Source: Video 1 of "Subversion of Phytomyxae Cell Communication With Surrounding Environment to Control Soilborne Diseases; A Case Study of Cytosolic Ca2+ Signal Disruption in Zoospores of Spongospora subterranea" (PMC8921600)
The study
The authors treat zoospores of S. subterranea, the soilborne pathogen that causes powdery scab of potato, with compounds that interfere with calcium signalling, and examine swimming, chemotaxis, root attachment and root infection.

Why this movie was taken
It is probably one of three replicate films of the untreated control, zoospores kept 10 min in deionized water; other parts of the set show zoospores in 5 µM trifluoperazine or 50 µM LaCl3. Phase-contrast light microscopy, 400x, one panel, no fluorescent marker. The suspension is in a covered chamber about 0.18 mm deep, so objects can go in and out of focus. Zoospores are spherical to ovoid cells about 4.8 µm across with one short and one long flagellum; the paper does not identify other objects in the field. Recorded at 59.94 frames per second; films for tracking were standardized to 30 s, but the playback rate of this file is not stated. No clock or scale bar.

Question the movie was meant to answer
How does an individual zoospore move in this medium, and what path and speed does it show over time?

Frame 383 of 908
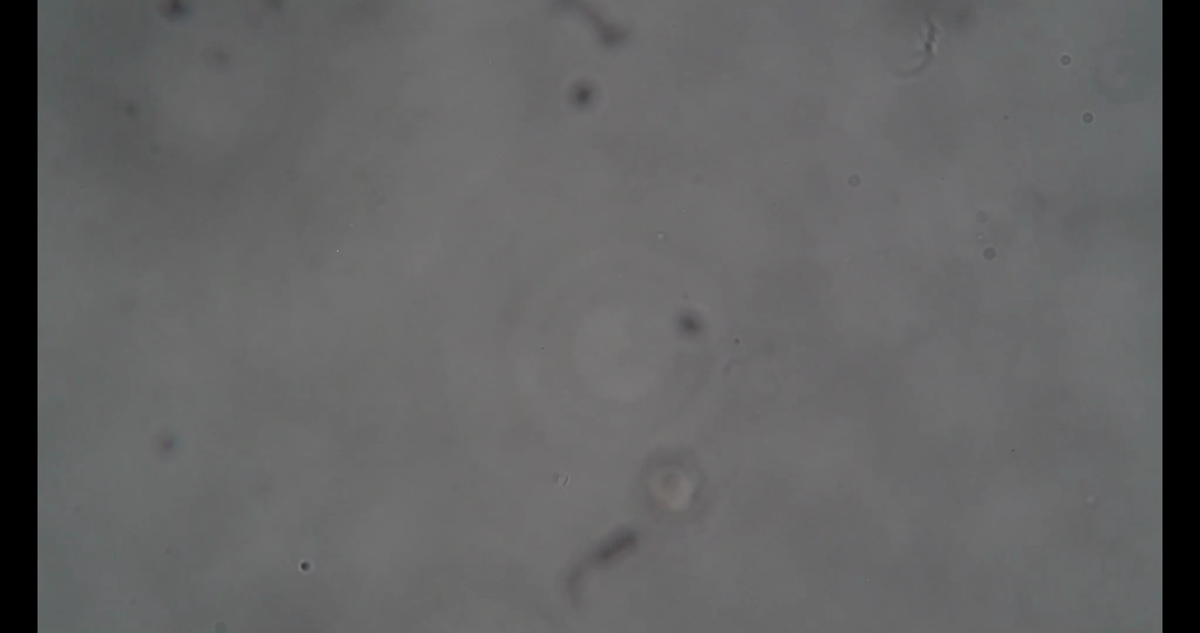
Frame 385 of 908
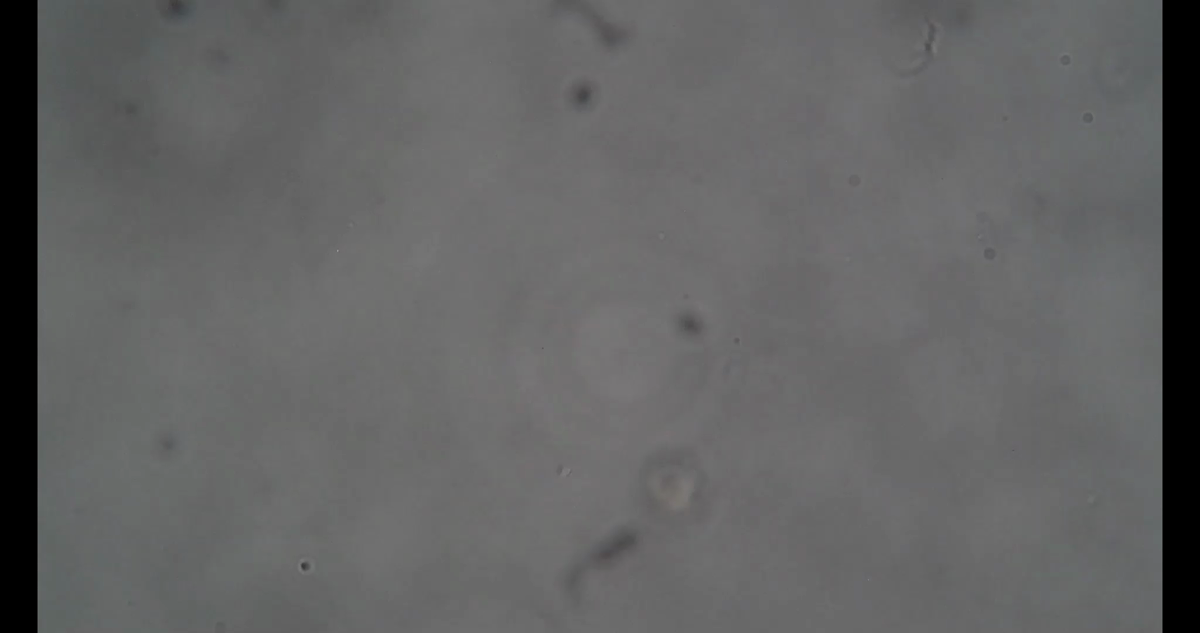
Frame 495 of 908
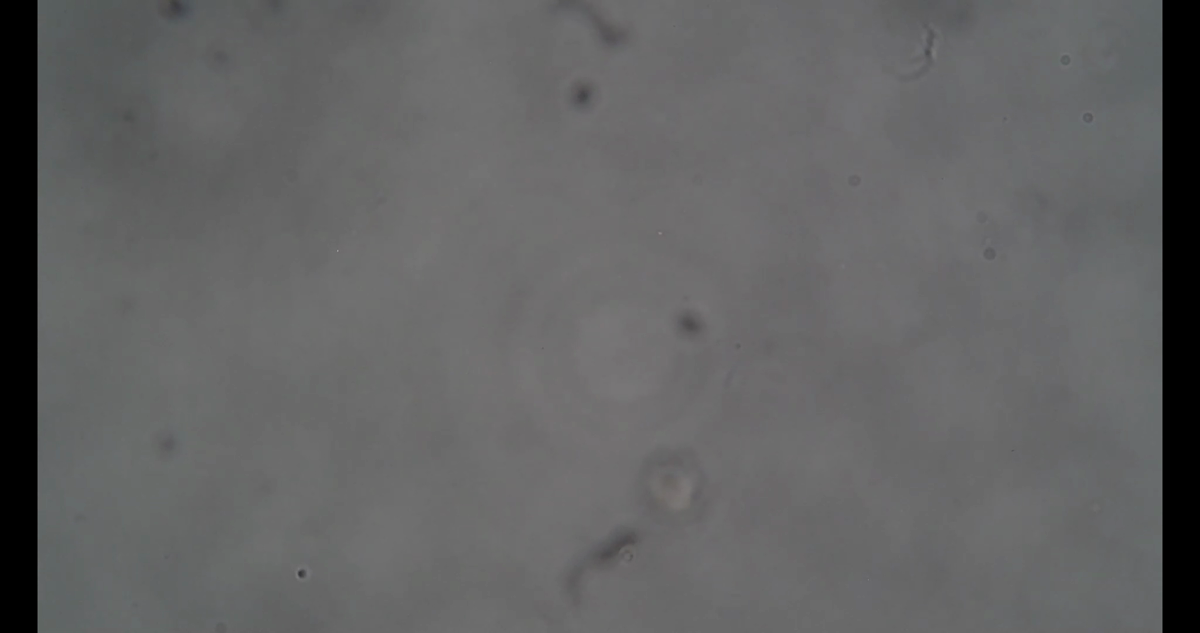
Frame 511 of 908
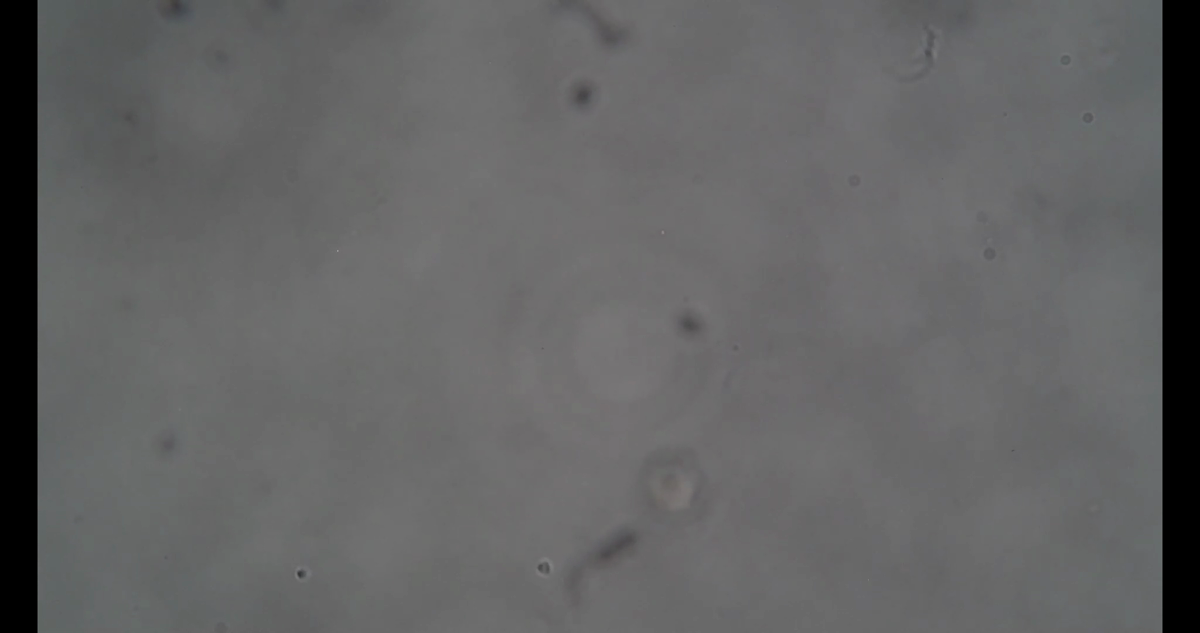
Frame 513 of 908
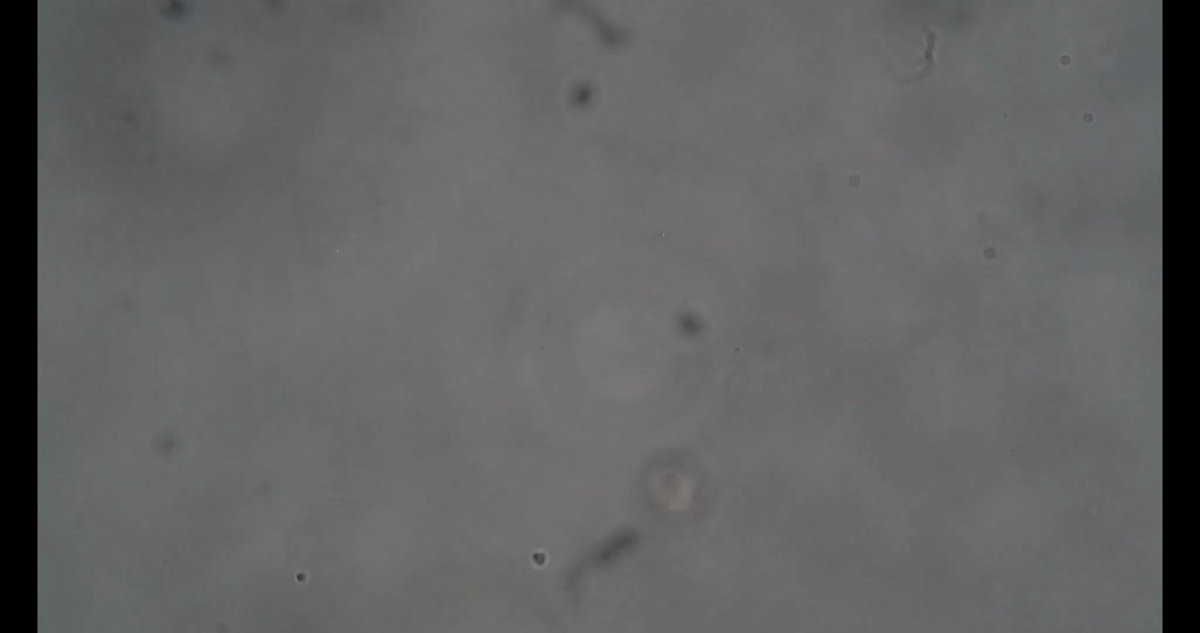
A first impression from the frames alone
Depth change and sideways shift have the relation expected from advance along a tilted helix axis, but the advance is confined to about three turns. Seen in frames: the cell's core changes from bright to dark and stays dark, while the ring moves about four diameters toward the elongated body. Before and after, the flank away from the haloed body lies further toward the dark-core side. Inference: for a ring tilted that way, moving along its axis toward the dark-core side should carry it sideways toward the opposite flank. The observed shift has a component that way, though it is mainly downward, so the match is partial. A steady helix should advance every turn; this one is nearly stationary for about nine turns, advances, then nearly stops again. A brief change in beat twist, or release from and recapture by a surface, could do this.

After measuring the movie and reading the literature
Circling zoospore tips its orbit, then screws forward
In one film, one zoospore swimming in near-closed loops once swung the tilt of its loop, moved roughly along the loop's own axis for about three to four turns, and then circled almost in place again.

A zoospore that swims in tight loops gets somewhere only if its loop moves. Here one cell circles about twenty times, mostly in one place, with one clear relocation. I found no such episode in the two other films that could be analysed, so nothing below is claimed for zoospores in general. The cause cannot be tested: flagella are unresolved, depth is uncalibrated and the walls are not located.

What is seen. Over about three to four turns the ring moves some 57 pixels down the screen and the core changes from bright to dark for good. The background stays sharp and in register, and a loose particle drifts only about 5 pixels while the ring shifts 35. Only one of ten two-turn windows shows a shift above 12 pixels.

The ring is a tilted circle. The direction in which it is foreshortened and the direction in which the core brightens agree to a median of 4.8 degrees, and 3.4 degrees in Video_3, so brightness reports depth rather than rolling.

The first reader rightly saw the left flank toward the dark-core side before and after, and found only a partial match with motion along the axis. What was missed is that the tilt turns during the shift: the ring changes from tall (63x87 pixels) to wide (92x60) and back, and the bright side swings from right to straight down and returns. Simulated rings of fixed tilt do not produce this; simulated rings whose tilt turns are recovered correctly.

Against the turned axis, the shift fits roughly. It points to 95 degrees, with foreshortening at 86 and brightness at 78, and the sign is right, since sliding within the loop would have brightened the core. Using the loop's own tilt as a ruler, I infer motion about 11 degrees from the axis and a pitch of about 24 pixels per turn.

What speaks against it. The 18-degree mismatch with the brightness direction excludes zero. At onset the mismatch is larger, at 70 degrees against 48 and 20. The tail is 36 degrees off. Core brightness rose over frames 180-390 without a matching shift, and a late displacement near frame 826 fits poorly and is not counted. Small movements in Video_3 do not follow its axis. Turning the axis is also not enough: a similar turn near frame 220 gave no advance.

The paper already plots ring-to-ring shifts in two dimensions, and its third axis is frame number. Swimmers whose helix axis turns are well known in sperm. This is one neat instance of a known kind.

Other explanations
1) Fixed-tilt helix advancing (the first reader's reading), about 6%: predicts a shift near 30-35 deg, observed 95; fixed-tilt surrogates do not rotate, ring shape swaps from tall to wide.
2) Reorientation plus displacement not tied to the axis (for example a turn or slip that happens to pass through focus), about 15%: favoured by the 18-deg residual, the onset mismatch and having one event; disfavoured by the correct sign and 13-18 deg agreement. Pure slip within the plane is the wrong sign.
3) Refocus or stage movement, <1%: background unchanged.
4) Cell rolling instead of depth change, about 2%: brightness direction follows the independent ellipse axis and the halo inverts with the core.
5) Release from and recapture by a surface, about 7%: loops are tilted up to about 50 deg before and after, implying a depth amplitude of about 33 px, so the cell is not lying on a wall; a nearby wall is not excluded.
6) Passive advection or an encounter with the elongated body, about 4%: the loose particle's drift stays small and the elongated body is defocused and does not move.

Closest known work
Nearest for the event: PMC4557273 (opened, passages): sea urchin sperm on 3D helices by holography; helix axis bends or turns sharply with changes of curvature and torsion. Same: a helical swimmer reorients its axis. Differs: stimulus gradient, real 3D tracking, sperm. Left as new: one uncalibrated instance in a plasmodiophorid zoospore in plain water, with pitch near zero before and after.
PMC8921600 (source, opened): same kind of cell, ring-to-ring shifts in 2D, no depth.
PMC8249298 (opened, passages): planar asymmetric beat gives a circle, out-of-plane beat a helix; candidate mechanism class, untested here.
PMC7617974 (opened, passages): Chlamydomonas model; small flagellar force asymmetry changes helix pitch, radius and axis.
PMC9068220 (opened, passages): Phytophthora zoospores; helix pitch 130 um, radius 4 um; turn by stopping. Differs: long-pitch runs.
PMC11554144: listing only, not opened. Merz 1992/1997: known only as cited by the source.

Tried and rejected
Single static tilt (direction wrong by about 60 deg). Focus, stage, drift or duplicated frames as cause. Late shift as a second event: one turn at the end of the film, depth unresolved, no net shift over 816-900. Video_3's apparent 29 px shift in its last window, of the wrong sign for axial advance: the turn-by-turn box centres show no such jump, so I treat it as a spline end effect. Turning the axis as sufficient trigger: azimuth about 57 deg with about 30 deg tilt near frame 220 gave no shift. Failed code: first fit crashed; first particle tracker stuck at its window, replaced by call-13 detections; first Video_2 tracker jumped to a fixed particle, redone, but its orbit fit is still poor and is not used as support. Micrometre speeds not given: scale and playback rate unknown.

